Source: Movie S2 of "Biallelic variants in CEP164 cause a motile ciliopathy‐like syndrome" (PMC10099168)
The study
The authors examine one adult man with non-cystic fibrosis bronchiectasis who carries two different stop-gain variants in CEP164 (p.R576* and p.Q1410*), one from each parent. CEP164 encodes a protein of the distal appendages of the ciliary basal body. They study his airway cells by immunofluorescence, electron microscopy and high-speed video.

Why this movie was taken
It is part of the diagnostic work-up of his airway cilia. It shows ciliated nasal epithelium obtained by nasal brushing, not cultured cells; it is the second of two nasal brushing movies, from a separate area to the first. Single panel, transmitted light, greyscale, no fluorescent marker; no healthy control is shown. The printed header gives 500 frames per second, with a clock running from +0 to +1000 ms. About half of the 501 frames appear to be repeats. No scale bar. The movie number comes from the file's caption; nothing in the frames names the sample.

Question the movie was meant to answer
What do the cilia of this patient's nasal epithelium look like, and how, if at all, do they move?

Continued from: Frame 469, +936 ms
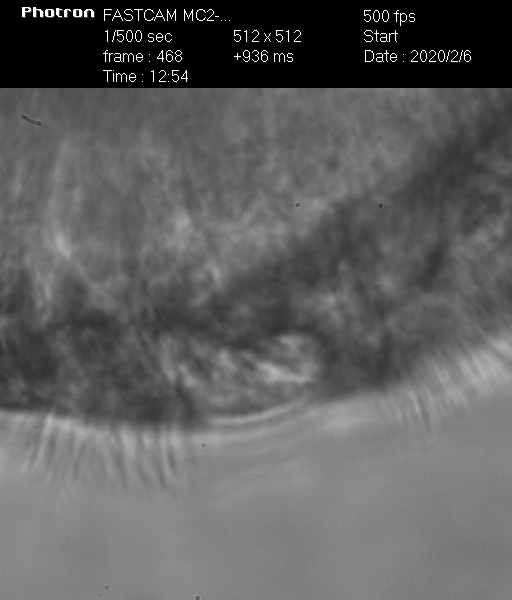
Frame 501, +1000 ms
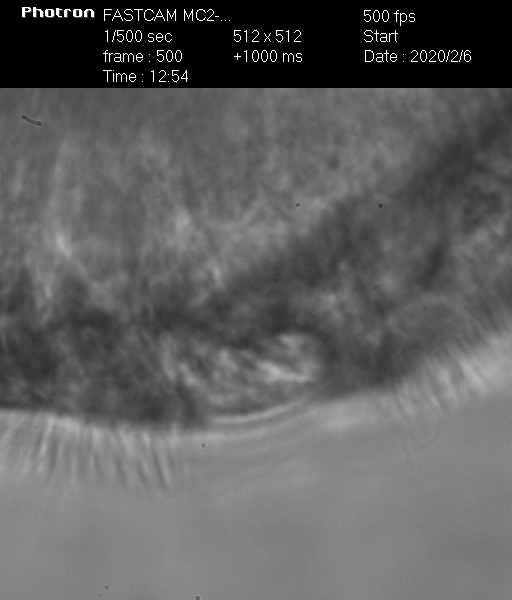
The cilia of both patches are still beating as the record ends, so dynein-driven bending lasts the full second. The larger patch's far cilia keep their bold lean away from the bulging cell until about +946 ms, break into finer, blurred shafts by +968 to +978 ms, and regain bold leaning shafts by +990 to +1000 ms. The near half begins another slow drift away from the bulging cell, and the edge tips move only slightly. In the smaller patch the steep set holds to about +958 ms, thins into fine slanted shafts by +968 to +978 ms, and by +1000 ms bolder shafts stand farther along, as the cilia drift toward the bulging cell.

Over the second, the larger patch's near half kept a slow beat of about 4.7 Hz, its far cilia an uneven one near 11 Hz, and the smaller patch about 9.4 Hz. This patient's cells therefore make motile cilia, which probably means some CEP164 function remains, since loss of CEP164 in mouse airway leaves few cilia (PMC5747467). The slow, small beat next to the bulging cell could be a mild defect, brushing damage or a stroke aimed toward the viewer. Without a control or a drifting particle to follow, I cannot say whether these cilia would clear mucus normally. The bulging cell never shows resolvable cilia, and its identity stays open.

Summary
In airway epithelium, multiciliated cells use dynein to bend many cilia and move mucus. CEP164, at the basal body's distal appendages, helps basal bodies dock and start cilia. In this patient's nasal strip, two ciliated patches flank a bulging cell with no resolvable cilia (+0 ms). Both patches change posture over tens of milliseconds while the cell bodies stay put, so the cilia themselves are beating.

Three groups keep different time. The half of the larger patch nearest the bulging cell sways slowly, with tips closest to that cell at about +85, +300, +520, +720 and +905 ms. That is about 4.7 beats per second, with tip excursions of about a sixth of a shaft length and less at the very edge. The far end of the same patch beats unevenly near 11 per second. The smaller patch beats at about 9.4 per second, drifting slowly toward the bulging cell and swinging back quickly (for example +480 to +504 ms), with a brief converging posture at +564 ms. Beating lasts the full second.

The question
The movie answers the question partly. It clearly shows that this patient's nasal cells bear cilia, seen as rows of fine shafts at +0, +260 and +1000 ms, and that these move; the reshaping of the smaller patch from +564 to +580 ms shows active bending. So neither ciliogenesis nor motility is abolished here. The motion is uneven: neighbouring groups differ about twofold in rate, and the visible sweep is small. The 4.7 Hz group is well below published nasal means of about 10 Hz or more, although 18 to 24% of ciliated edges from healthy children also showed dyskinetic areas (PMC7545929). One plane without a control or a stated temperature cannot settle cilia number per cell, true amplitude or mucus clearance, nor show that the CEP164 variants cause the difference.

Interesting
1. The larger patch's near half beats at under 5 Hz while its far end and the smaller patch beat at about twice that rate. I am confident of the difference, not of its cause: weak dynein drive, brushing damage, or a stroke seen mostly end-on. Cilia from this patient's cultured cells are captioned at 14.49 Hz in a companion movie, so a fixed limit on beat rate is unlikely. Top-view imaging and repeat brushings would test this.

2. Because the two halves of the larger patch run at different rates, they split into opposite leans at +224 and again at +920 ms. The near half itself moves almost in unison, so coordination seems to fail between groups rather than within one. The quick phase points the same way along the tissue in the near half and the smaller patch, which suggests shared polarity, with moderate confidence. Basal foot orientation by electron microscopy would test it.

3. The bulging cell shows no resolvable cilia throughout. It might be secretory, damaged, or a multiciliated cell whose basal bodies failed to dock. I am confident of the appearance only in this plane. Focus stacks, then staining for MUC5AC, FOXJ1, acetylated tubulin and centrin, would identify it; undocked basal bodies, as in mice lacking CEP164 (PMC5747467), would point to CEP164.

